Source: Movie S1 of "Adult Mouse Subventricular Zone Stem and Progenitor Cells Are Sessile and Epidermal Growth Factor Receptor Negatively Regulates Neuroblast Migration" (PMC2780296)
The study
The authors use two-photon time-lapse imaging of acute brain slices from GFP mouse lines, followed by immunostaining, to ask which cell types of the adult subventricular zone (SVZ) and rostral migratory stream (RMS) are motile. The RMS is a densely packed corridor of cells between the SVZ and the olfactory bulb.

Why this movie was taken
It is part of the survey of stem and progenitor cells. It shows the RMS in a 300 µm sagittal slice from a 1–2 month old CSH-nestin-GFP mouse, with no drug treatment. GFP is shown in greyscale: in this line bright cells are stem and transit-amplifying progenitor cells, and dim cells are neuroblasts. Single panel; each time point comes from 51 optical sections 1 µm apart, taken every 3 min. The printed clock runs from 0 to 2 h 06 min. Field 353 × 353 µm; scale bar 50 µm.

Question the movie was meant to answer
What, if any, movement do bright and dim GFP cells in the RMS show over about two hours?

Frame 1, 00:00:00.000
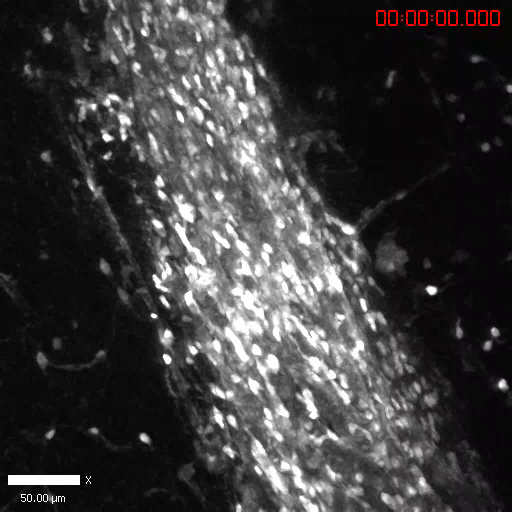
The rostral migratory stream is the corridor along which the adult brain supplies new interneurons to the olfactory bulb. Stem cells with astrocytic features and transit-amplifying progenitors generate neuroblasts in the SVZ and, to a lesser extent, along the stream. In other work, neuroblasts travel in chains ensheathed by astrocytic processes [PMC4820452]: each extends a leading process, then pulls its nucleus forward, at average speeds near 40 to 60 µm per hour in slices [PMC3038882, PMC4324876]. Whether the stem and progenitor cells also move is less clear, and this untreated slice tests it. Nestin-GFP brightness separates the classes, since neuroblasts are thought to retain only weak GFP as they differentiate.

At the start, the stream is a dense band over 100 µm wide, sharply set off from sparsely labelled parenchyma. Bright, presumptive stem and progenitor cells are scattered throughout, many with somata or short processes elongated along the stream, among tightly packed dim cells that are probably mostly neuroblasts. One bright border cell sits at the base of a strand that runs almost 60 µm into the parenchyma. The strand has paired edges and swellings along it, so it may be a capillary with associated cells rather than a process of that cell. The isolated cells outside could be glia or vessel-associated cells. Because the depth projection overlays cells, some apparent dimness or clustering may be misleading. Alignment suggests a migratory axis, but one frame cannot show motion or its direction.

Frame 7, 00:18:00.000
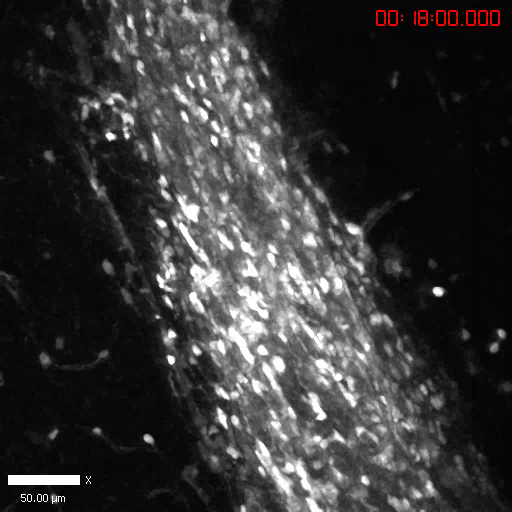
Over these 18 minutes neither the bright stem and progenitor cells nor the dimmer cells that can be followed between them migrate along the stream. Long, stream-aligned bright cells and the large bright soma near the middle keep their shapes and neighbours. Their shift of about 3 to 4 µm, mostly across the stream, is shared by isolated cells outside it, so it is slice drift. Once that drift is allowed for, dim profiles that stay visible end within about 1 µm of where they began, no farther than bright ones. Other dim profiles do fade or appear, which neuroblasts slipping past one another would cause, but so would overlap, noise and small depth changes. In other slice work, neuroblasts average about 42 to 60 µm per hour [PMC3038882, PMC4324876], which would carry a steadily moving cell some 13 to 18 µm in this time, and they pause often. No such path stands out here, though the faintest cells in the crowd could be missed.

The bright border cell stays anchored, and the strand running from it into the parenchyma looks shorter. Several nearby parenchymal cells fade too, so a focal shift is likelier than retraction. Short observation cannot exclude slow or intermittent movement.

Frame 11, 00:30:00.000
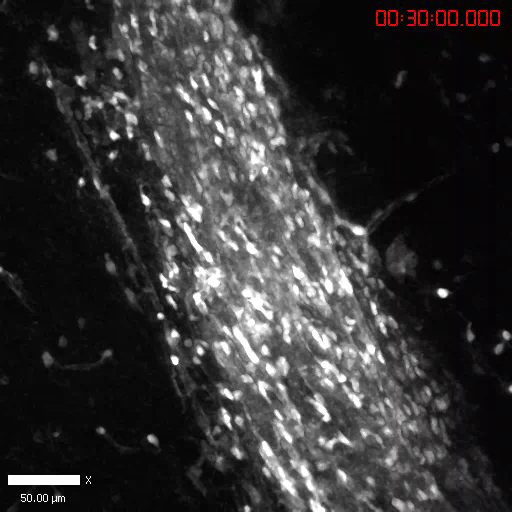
The bright stem and progenitor cells still hold position at 30 minutes, and the weakly labelled, presumptive neuroblasts that can be followed hold theirs too. The thick rod-shaped bright cells in mid-stream keep their length, orientation and neighbours; their displacement of about 3 µm matches that of isolated cells outside the stream, so it is again slice drift. Between them, roughly two thirds of the dim profiles still lie within 2 µm of their earlier places after 12 minutes. The dim pattern flickers from step to step, but it does not stream past the bright cells as a group of steadily migrating neuroblasts would. Some may be paused, and faint movers could be hidden by cells above or below them. One bright elongated profile beside a round soma loses its tail within minutes, perhaps a process shortening or a cell moving out of an overlap; the soma dims as well, so a depth change may contribute.

The strand at the border cell now reaches farther than at the start of the interval, and extra cells appear beside the stream, all between 27 and 30 minutes. Such simultaneous appearance points to a depth shift, not outgrowth or migration, and supports the earlier doubt about retraction.

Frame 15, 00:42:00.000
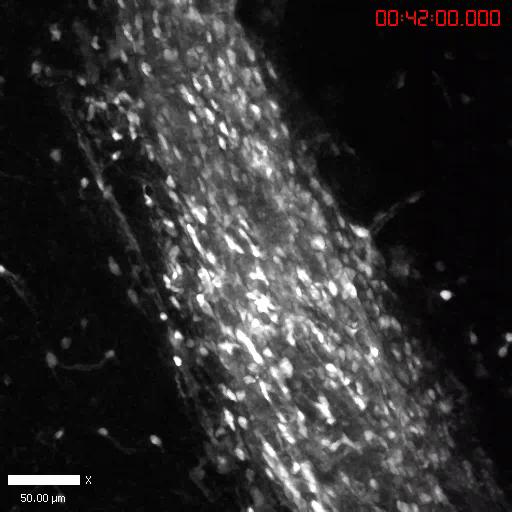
The bright progenitor framework stays in place, but some bright cells in the stream seem to change shape. The two long rods keep their alignment and neighbours, and their shift of about 2 to 3 µm matches that of parenchymal cells, so they show no net migration. A bright mid-stream cell that looked beaded becomes a continuous spindle over several frames, and a bright body becomes distinct beside the central cluster. This could be process remodelling or a short soma displacement, though cells overlapping in projection could look the same.

The dim, presumptive neuroblasts also mostly stay put: about two thirds of their profiles remain within 2 µm over these 12 minutes, and those followed throughout shift only about 1 µm beyond the drift. The remainder fade or appear without a path I can trace. Some neuroblasts may be pausing, and faint moving ones may be lost in the crowd.

From 39 to 42 minutes the pale round body beside the border cell fades and another parenchymal cell appears, so the imaged depth has probably shifted again. Such shifts alter the dim pattern as well, so flicker alone is not evidence of migration.

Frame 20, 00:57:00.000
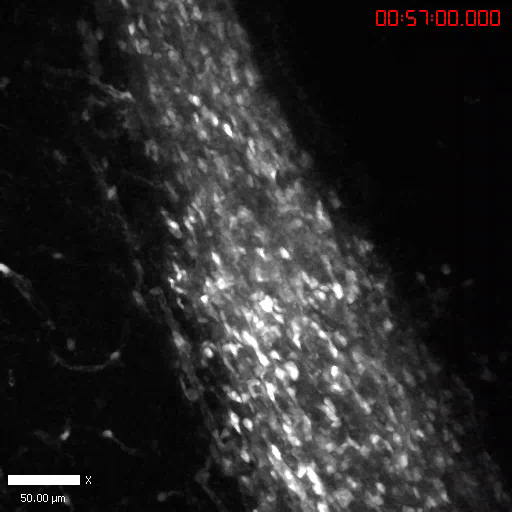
The bright stem and progenitor cells show no net migration up to 54 minutes. The two mid-stream rods keep their orientation and neighbours. The star-like central cluster separates into distinct bodies at 45 minutes, just as the border strand and pale body dim, and the mid-stream spindle looks beaded again by 48 to 51 minutes. Overlapping cells shifting in depth explain such reversible changes more simply than soma movement or process remodelling. The dim profiles that can be followed to 54 minutes also stay within 1 to 2 µm once drift is allowed for, so they give no sign of neuroblasts streaming past.

The large change that begins by 54 minutes and is complete at 57 is not cellular. The border cell, its strand and parenchymal cells beside it are already fading at 54; by 57 they and most of the upper rod have vanished, while a branched process stands out beside the stream, so a different depth is now sampled. The surviving lower rod has moved about 4 µm since 42 minutes, close to the drift of parenchymal cells. Cells missing now have not necessarily migrated or lost nestin-GFP, and dim-cell comparisons across this step are unreliable.

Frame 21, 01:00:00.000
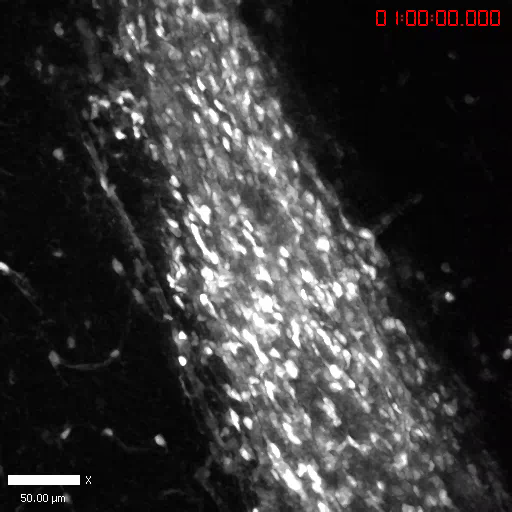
The bright stem and progenitor cells did not leave or lose their GFP: those missing at 57 minutes are back three minutes later. The upper mid-stream rod, about 30 µm long, again lies along the stream in its familiar setting, and the border cell reappears with the strand beside it visible for roughly 40 µm into the parenchyma. Meanwhile the branched process beside the stream disappears and a cluster of small bright cells returns in its place. No cell could migrate, grow a process or make enough GFP to cause all this in one interval, so the imaged depth has shifted back, which supports the earlier reading. The signal, which had slowly weakened over the first 54 minutes, also recovers, so that decline was not mainly GFP loss.

Cells sampled at both times, including the lower rod and the large central soma, barely move. The upper rod's return after this gap suggests that at least some bright cells stay anchored for an hour, though slow or intermittent movement by others remains possible. The dim, presumptive neuroblasts cannot be compared with the 57-minute view, but about two thirds of the profiles seen at 54 minutes are found again within 2 µm at 1:00. Much of the dim pattern therefore returned with the depth rather than being newly arranged.

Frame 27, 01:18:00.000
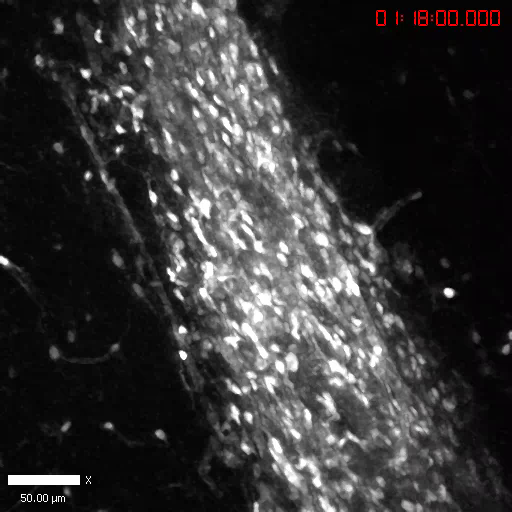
The bright stem and progenitor cells remain anchored through 78 minutes. Both mid-stream rods keep their length, orientation and neighbours, and their shift of about 3 to 4 µm matches that of cells in the parenchyma, so slice drift explains it. The border cell also stays put. The strand beside it looks brighter, but its tip reaches about the same point, so this is not outgrowth.

Several small cells beside the stream and one bright parenchymal cell appear by 1:03, fade or vanish at 1:12 and return by 1:15. That reversal points to alternating imaging depth, not cells arriving or switching on nestin-GFP.

Some bright cells may still be changing locally: the central cluster now shows smaller, more separate bodies, and the nearby fan of short processes is sparser. Process remodelling or small soma movements within a stationary group would fit, but so would overlap in depth. Between 1:03 and 1:18, when the tissue sampled looks similar, over half of the dim profiles are still within 2 µm of their earlier places, and those followed throughout move only about 1 µm. Most dim cells that can be recognised are therefore not migrating through the framework in this quarter hour. Faint, overlapped or briefly moving neuroblasts could still escape notice.

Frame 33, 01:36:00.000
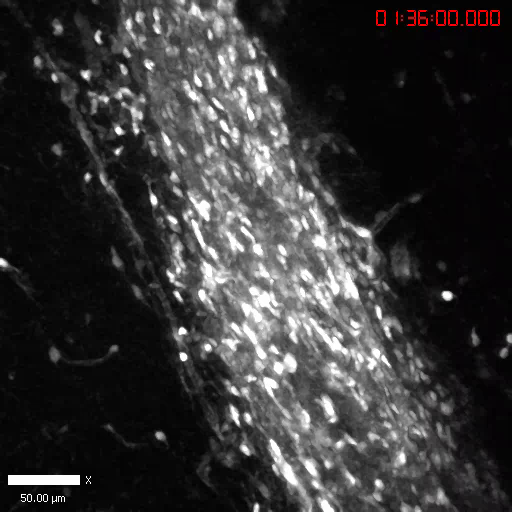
The bright stem and progenitor cells remain anchored through 96 minutes. Both mid-stream rods and the large central soma keep their shape, orientation and neighbours, and the border cell shifts about 2 to 3 µm, in step with a nearby parenchymal cell, so slice drift explains it. The persistence of the elongated cells shows that alignment with the stream does not by itself mean migration. They may instead be contacting the surrounding cells or vessels.

The pale body beside the border cell becomes clearer by 1:21 and stays, while the long strand outside the opposite border gains a more continuous, tube-like outline. At that same step a bright cell near the border side gains a taper of about 10 µm along the stream. These sudden changes, spread across separate structures, point to a small depth shift, so the taper need not be new growth.

The dim, presumptive neuroblasts show no more travel than the bright cells in the steadier frames that follow. From 1:21 to 1:36 about six in ten of their profiles stay within 2 µm, and those followed throughout shift about 1 µm. The rest flicker without a traceable path, so slow streaming of faint cells is neither shown nor excluded, and subtle remodelling of bright cells remains uncertain.

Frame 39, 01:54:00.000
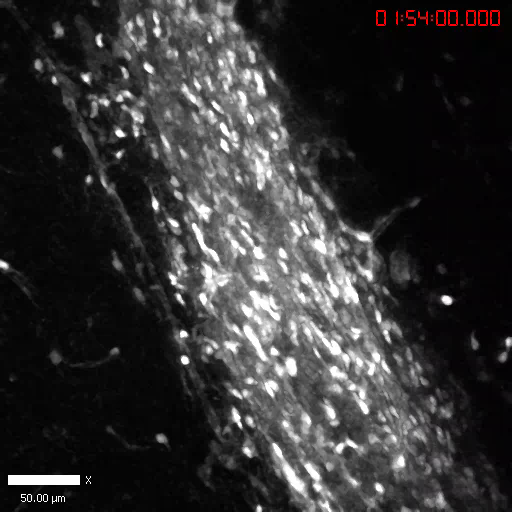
The bright stem and progenitor cells still show no net migration, but two of them change outline locally. Just below the large central soma, a bright cell trails a thin, stream-aligned tail of roughly 20 to 25 µm at 1:36 to 1:39. The far part fades by 1:42, and only a stub is clear from 1:48, while the cell body stays. Near the border side, the taper on another bright cell shortens between 1:48 and 1:54, again without the soma moving. The border strand and the pale body remain visible, but a fainter parenchymal cell brightens and then fades between 1:36 and 1:51, so a small depth change is not excluded. Process retraction would fit, as would slender neighbouring cells slipping out of overlap. The smaller body beside the large soma also becomes less distinct, and the central cluster changes outline again.

Both rods, the large soma, the border cell and a bright parenchymal cell share a shift of about 1 to 3 µm, which is slice drift. The dim profiles that can be followed keep their places to within 1 to 2 µm, like the bright cells. They give no evidence of neuroblasts migrating past, although faint cells in the crowd could do so unseen.

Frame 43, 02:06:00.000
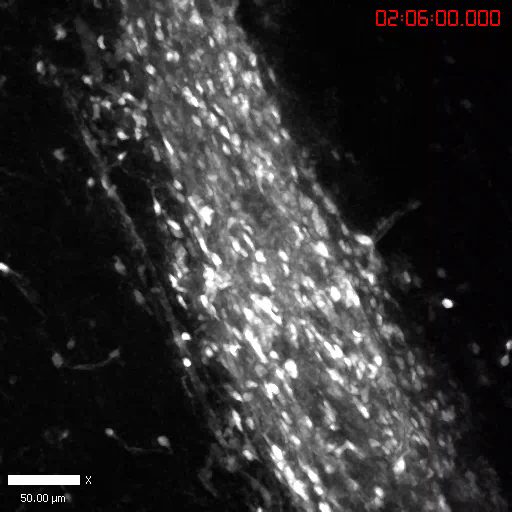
The bright stem and progenitor cells end the two hours anchored. The lower rod, the large central soma and an isolated parenchymal cell share a shift of about 1 to 3 µm, which again fits slice drift. The upper rod looks thinner by 2:06, but as the pale body beside the border cell and another parenchymal cell fade over the last frames, a depth shift is likelier than process thinning. One elongated bright cell near the border side loses the rest of its taper by 1:57 and stays round, without travelling. Because that taper first came into view at 1:21 together with other depth-sensitive structures, a slow depth change could also have removed it. Below the large soma, a thin line again marks the path of the tail that faded earlier, so that loss was not lasting and full retraction becomes less likely.

The dim profiles that can be followed to the end stay within about 1 µm, as the bright ones do, while fainter ones come and go without a path. Neuroblasts in other slices do migrate through such astrocyte-lined corridors, so some may be moving unseen or pausing here, but this movie does not show it. It best supports stable positions for the recognisable cells, bright and dim, while slow, intermittent or local movement cannot be excluded.

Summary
The rostral migratory stream carries new neuroblasts toward the olfactory bulb. Other work shows them moving in chains among astrocytic processes [PMC4820452], while stem and progenitor cells lie within the same corridor. In this untreated slice, the recognisable bright nestin-GFP cells act as a fixed framework. From 0:00 to 2:06, two elongated mid-stream cells, a large central soma and a border cell keep their neighbours and alignment. They shift roughly 12 µm in total, mostly across the stream, but isolated parenchymal cells do too, so the slice drifted. Bright cells that vanished at 0:57 were back by 1:00, which reflects a depth change rather than migration or GFP loss. A few bright cells changed outline locally, but these changes were mostly reversible or coincided with depth shifts. Dim, presumptive neuroblasts flickered between these cells, yet the profiles that could be followed moved no farther than the bright ones, about 1 µm per interval beyond the drift. Streaming of neuroblasts past the framework is therefore not shown; faint or overlapped movers could have been missed.

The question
The movie answers the question partly. For recognisable bright cells it is fairly clear: they show no net migration over two hours, as the elongated cells, central soma and border cell show at 0:00, 0:30, 1:00, 1:36 and 2:06. Some may remodel processes slightly, and slow or rare migration by crowded bright cells is not excluded. For dim cells, between depth-matched frames such as 0:54 and 1:00, 1:03 and 1:18, or 1:21 and 1:36, about six in ten profiles stay within 2 µm. In the study's Mash1-GFP slice, where chain migration is visible, the same comparison over 18 minutes keeps only about a quarter of dim profiles (here 44 to 57%). Another nestin-GFP slice from the study shows cells plainly migrating, so the quiet seen here is not a limit of the label. Published neuroblast speeds of about 42 to 60 µm per hour [PMC3038882, PMC4324876] would give long paths over two hours; none was found, but a faint cell moving through this dense projection could go unseen. No speed, direction or moving fraction can be given. Brightness alone also does not prove each cell's identity.

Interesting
1. Stationary bright cells are elongated along the stream. They may be astrocyte-like cells whose shape follows, and perhaps guides, neuroblast chains. Alignment without net migration is well supported; guidance is a guess. Post-imaging GFAP and doublecortin staining, then ablating single aligned cells while tracking labelled neuroblasts, would test it.

2. One bright cell loses most of a 20–25 µm tail while its body stays (1:36–1:48), and another loses a short taper (1:48–1:57). Progenitors may probe their surroundings without travelling. Confidence is low, because a line returns along the tail's path by 2:06 and the taper had appeared at a depth shift. Sparse membrane labelling, inspected in single optical sections at shorter intervals, would separate these.

3. Outside the stream, paired somata joined by a thin curved process persist for two hours, and a strand with paired edges and swellings leaves the border cell. A long tube-like strand also runs beside the opposite border. They resemble capillaries with pericytes; in adult mice, vessels outline the stream and run parallel to it [PMC8583928]. The structures' stability is clear; their identity is uncertain. Vessel dye with PDGFRβ and GFAP staining would test it.

